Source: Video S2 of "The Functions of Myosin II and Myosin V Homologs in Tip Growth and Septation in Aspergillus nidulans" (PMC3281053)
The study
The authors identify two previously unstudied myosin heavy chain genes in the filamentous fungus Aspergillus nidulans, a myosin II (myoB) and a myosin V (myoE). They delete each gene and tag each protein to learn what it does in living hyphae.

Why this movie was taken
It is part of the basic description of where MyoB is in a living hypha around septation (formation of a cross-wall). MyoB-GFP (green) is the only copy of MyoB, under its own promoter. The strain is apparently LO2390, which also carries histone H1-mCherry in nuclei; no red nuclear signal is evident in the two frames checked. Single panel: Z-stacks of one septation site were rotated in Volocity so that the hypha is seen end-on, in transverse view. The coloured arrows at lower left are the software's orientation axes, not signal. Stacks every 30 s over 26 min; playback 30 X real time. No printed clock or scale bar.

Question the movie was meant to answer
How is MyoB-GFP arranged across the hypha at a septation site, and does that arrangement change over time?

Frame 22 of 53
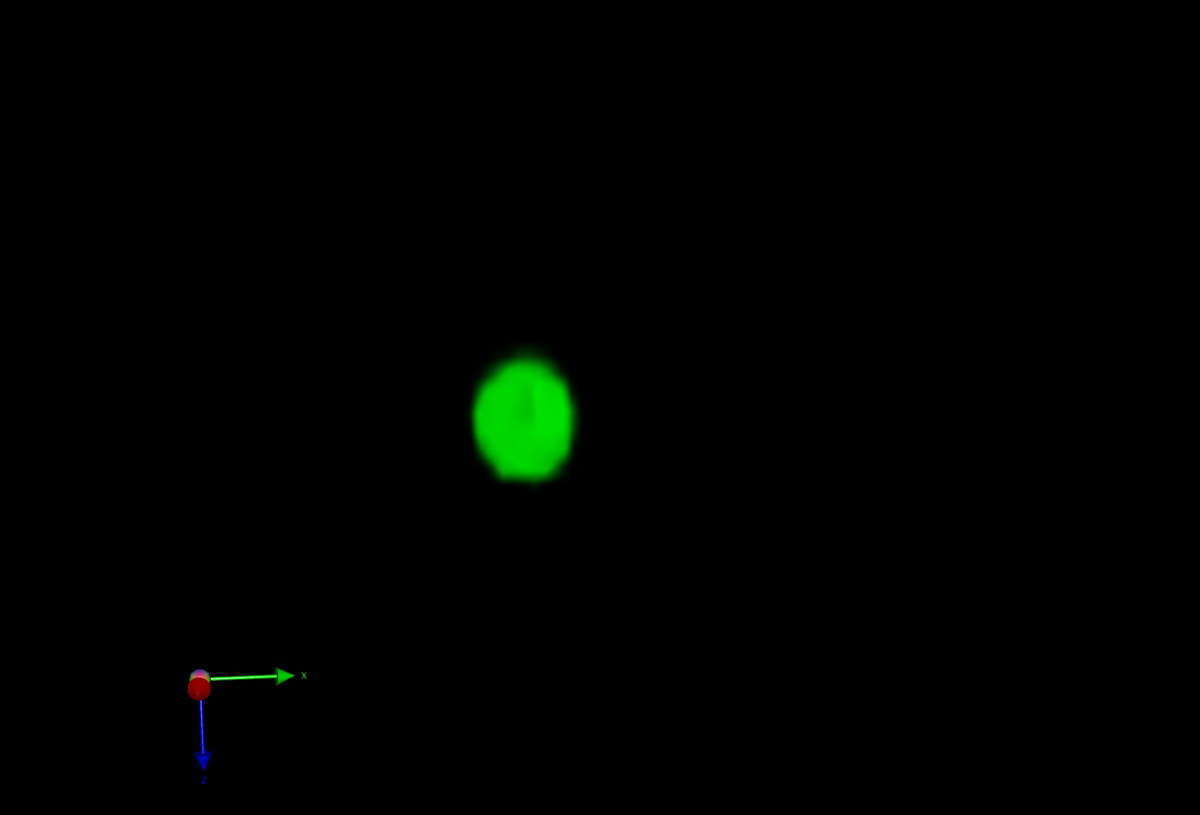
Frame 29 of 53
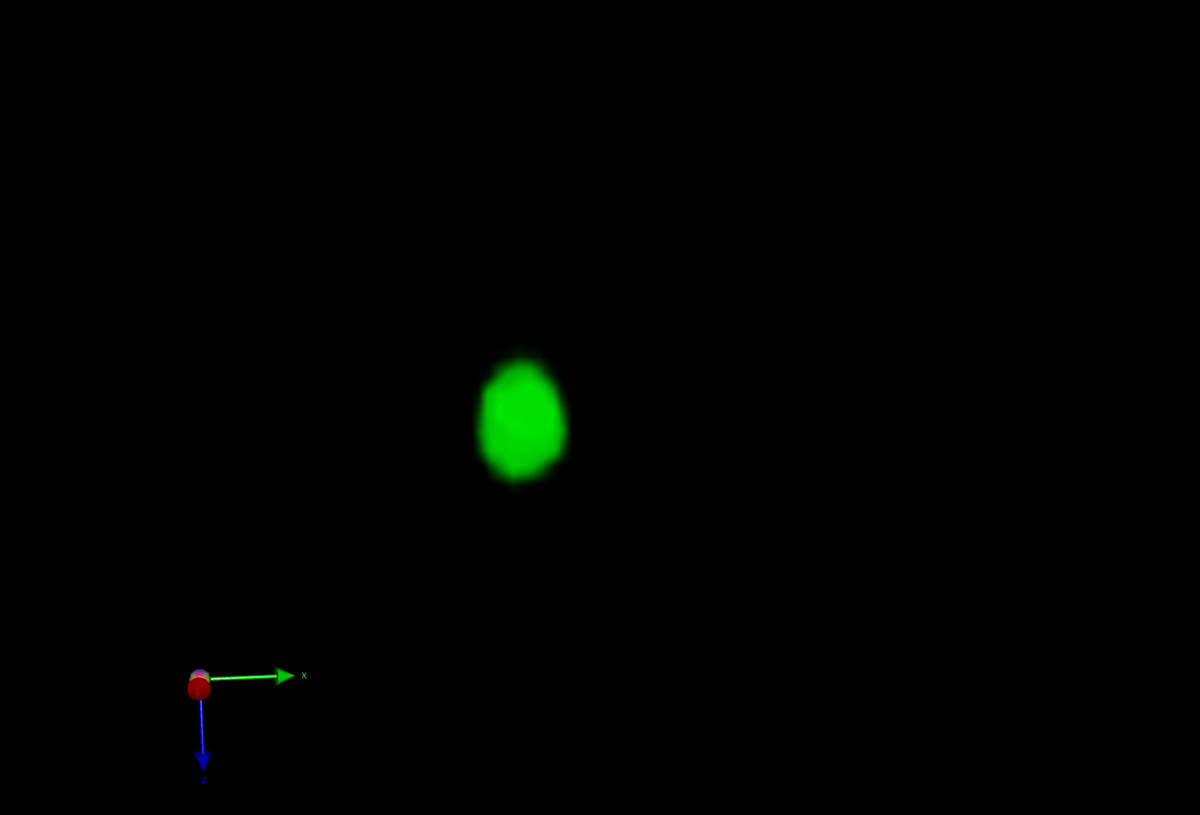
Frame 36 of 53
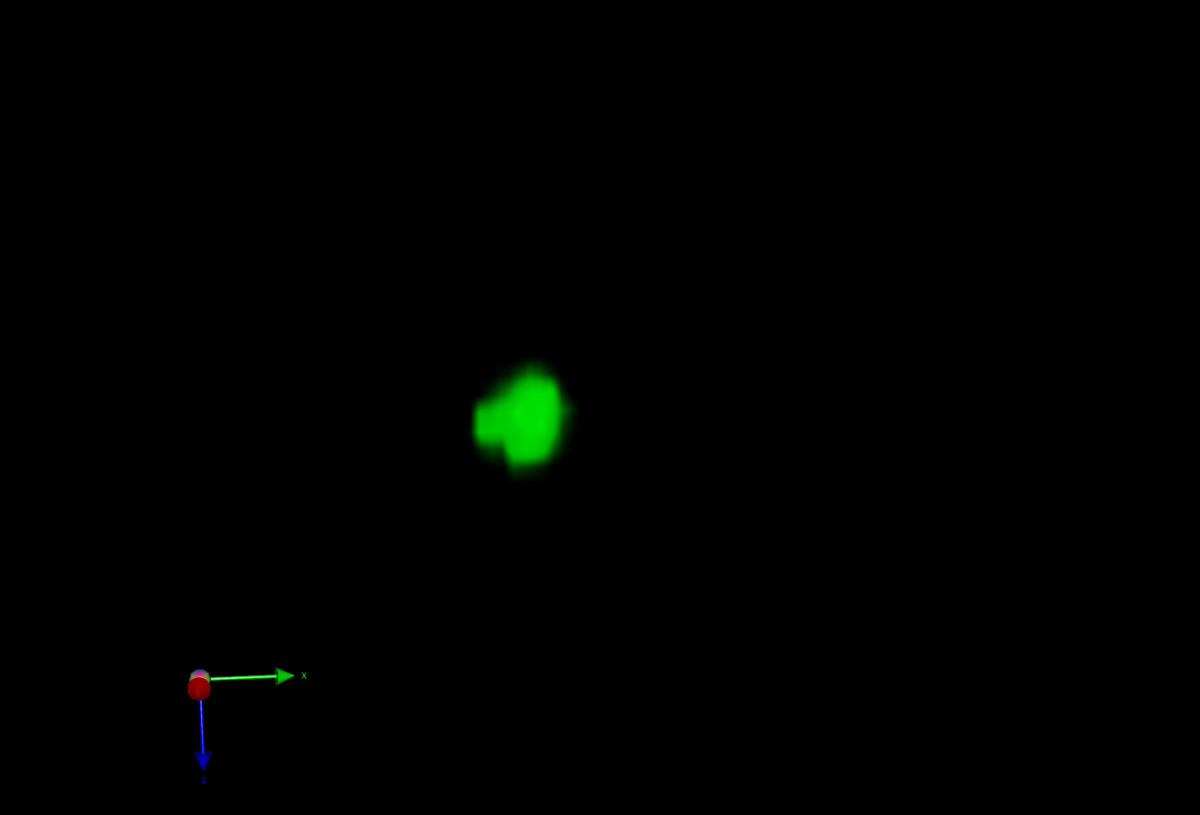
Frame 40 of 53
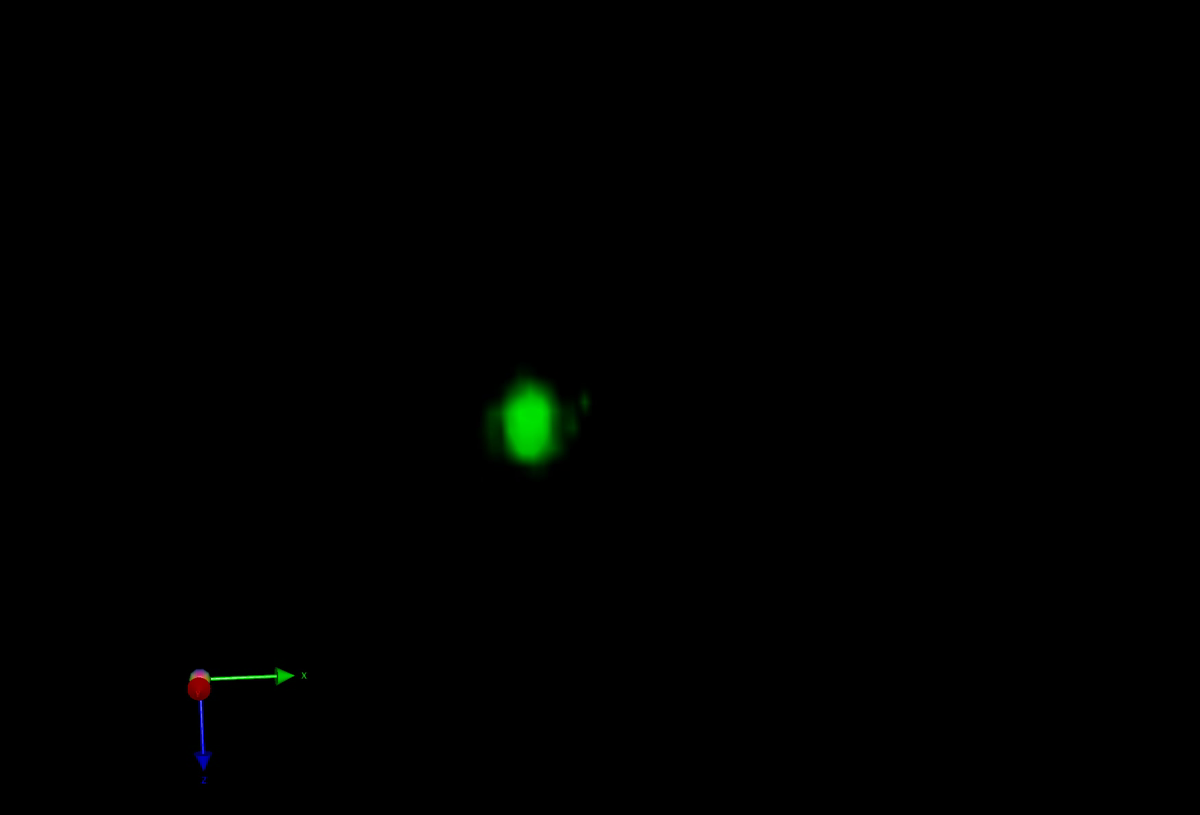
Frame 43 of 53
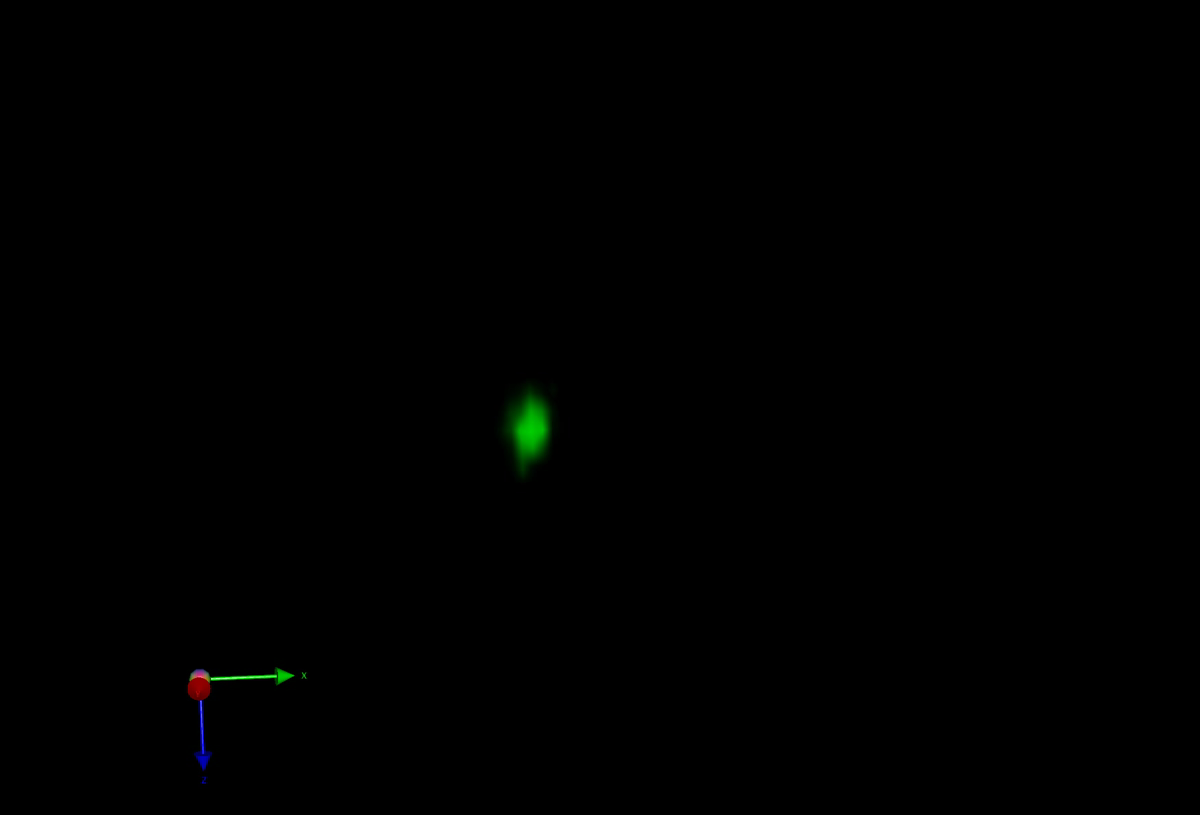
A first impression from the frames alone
The two flanks appear to let go in turn, each leaving MyoB near the old cortex. Seen: from about 14.5 to 18 min the flank that was weaker at the start carries a lobe out near the ring's former edge, and the dense core pulls away from it. Between frames 37 and 38 the opposite flank retreats abruptly within 30 s, and a spot with a weak bridge stands outside it near the former edge on that side. That spot site also shows faint MyoB in frames 34, 36, 40 and 41. The notes describe these patches but not the side-to-side order or the match between each flank's inward step and MyoB left behind. Inference: MyoB may be anchored to the lateral cortex, and constriction may proceed by sequential local release, each side stalling while it is tethered. Known: fission yeast rings expel actomyosin bundles as they contract, and Video S1 shows strings reaching along the hypha from shrinking septa. Alternatives are unrelated strings at other positions along the hypha that project beside the core, or new capture at the cortex.

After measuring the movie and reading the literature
Patches beside a closing myosin ring are mixed
At one closing cross-wall in a fungus, bright bits beside the myosin ring come partly from myosin strings running along the cell, already shown by the authors, and partly from myosin at the level of the ring, and measurement does not support the idea that the two sides let go in turn.

Tests the claim needs but that cannot be run here: raw stacks, actin and membrane markers, many septa, laser cutting. Anchoring and release are untested. Everything below is one septum, with three neighbours checked for strings only.

When this fungus builds a cross-wall, myosin II (MyoB) forms a ring that fills, shrinks and vanishes. The first reader saw patches beside the shrinking disk and proposed that the flanks are tethered and let go in turn.

The patches are real. Their ordering into stepwise release is not supported. The left flank had narrowed from x=464 to 485, then moved back out to 475-476 as its outer signal returned, so that lobe was not simply left behind. The right flank's jump at 37-38 came with inward moves at the top and left as well, though not at the bottom; area fell to 0.71, and the right edge partly rebounded.

The side view exists. Video S2 is the boxed septum of Video S1, with a lag of 26 frames. There, strings stand on or near the right end of the bar at frames 34 and 38-40; the one at 34 precedes by 2 min the step it was meant to explain.

I first took this to mean that the right spots are strings seen end-on. A column-matched check narrowed that. Off-plane signal is the brighter in 3 of 7 frames with right spots; bar-level signal is in 4 of 7. Across frames 34-42 the right outer signal follows bar-level MyoB (r=0.93), not off-plane MyoB (0.22); the left gives 0.97. Blur from the bar's end inflates these values, but the fair statement is a mixture: strings along the hypha plus MyoB at ring level. The first reader's location was therefore partly right, and the release mechanism remains unsupported.

Strong off-plane strings pass the same test in 3 of 4 septa: 8, 2, 1 and 0 of 17 frames.

The source paper says MyoB moves away in strings, and Fig 2A at 29:30 puts an arrow on the string at this very septum, the moment of frame 34. Fig 2B at 35:30 shows the side spots without comment. Fig S2 shows the tagged strain growing like control. Nearest other work: bundle expulsion from fission yeast rings (PMC5077295), shedding along the septum (PMC11433389), and Neurospora filaments travelling between septa (PMC4011870).

What is left is a possible ring-level re-extension on one flank of one septum. Whether strings leave or arrive cannot be settled at 30 s intervals.

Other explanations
Sequential anchor release (first reader), about 0.1. For: bar-level MyoB on both flanks; left lobe mostly precedes the right spots; eccentric closure. Against: right string present at f34, 2 min before the 37->38 step; that step involves N, NE, E and W; the left lobe is a re-extension. The cause is untested.
Only off-plane strings projected beside the core, about 0.15. For: strings seen at f34, f38-40. Against: bar-level brighter in 4 of 7 right-spot frames; r=0.22.
Shedding within the septal plane, as in fission yeast, about 0.45 for part of the left lobe and about 0.25 for part of the right. For: r=0.97 left and 0.93 right with bar-level signal. Against: off-plane tails and strings; bar-end blur.
New capture of MyoB at the cortex, about 0.15. For: left signal grows back. Against: not separable from departure at 30 s.
Display cut-off or focus, about 0.3 for part of the 37->38 jump. For: shrinkage on several sides with partial rebound. Against: not on S or SW; flank features appear in both movies. (Estimates are not exclusive.)

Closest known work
PMC3281053 (opened, source): same septum, strings leaving it; does not discuss flank order or MyoB re-extending at ring level.
PMC5077295 (opened, passages): nearest outside the paper. Fission yeast rings expel micron-scale actomyosin bundles, more at late stages and high curvature. Same kind of event; different organism, much of it in spheroplasts or isolated rings.
PMC11433389 (opened, passages): S. pombe rings shed fragments along the ingressing septum, in the ring plane, in the second half of constriction. Closest to bar-level flank MyoB; differs from the strings along the hypha.
PMC4011870 (opened): Neurospora MYO-2 filaments from a recently formed septum travel to the next site.
PMC12422587 (opened, passages): A. nidulans actin reporters; passages read do not cover shedding.
PMC10709429 (search listing only): asymmetric closure in C. elegans embryos.
LEFT AS NEW: only the possible ring-level re-extension on one flank, in one Aspergillus septum.

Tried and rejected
My first reading, that the right spots are essentially all off-plane strings (about 0.9), was dropped after a check: 3 of 7 frames for, 4 of 7 against, r=0.22 off-plane v 0.93 bar-level. Crops in checks missed the ring; y limits in a check cut it, so its sums are not used (remeasured). Matching S1 septa by total intensity was ambiguous (0.87-0.98 across all four); the detrended test fixed the lag at the boxed site but was not run on the others. S1 edge tracks were too coarse for a flank order; in-plane right edge there moved out at f38 (177.6 to 178.2), not in, the string foot included. Low septum shows no strong off-plane string (0 of 17). Videos S3-S7 not opened: no MyoB.

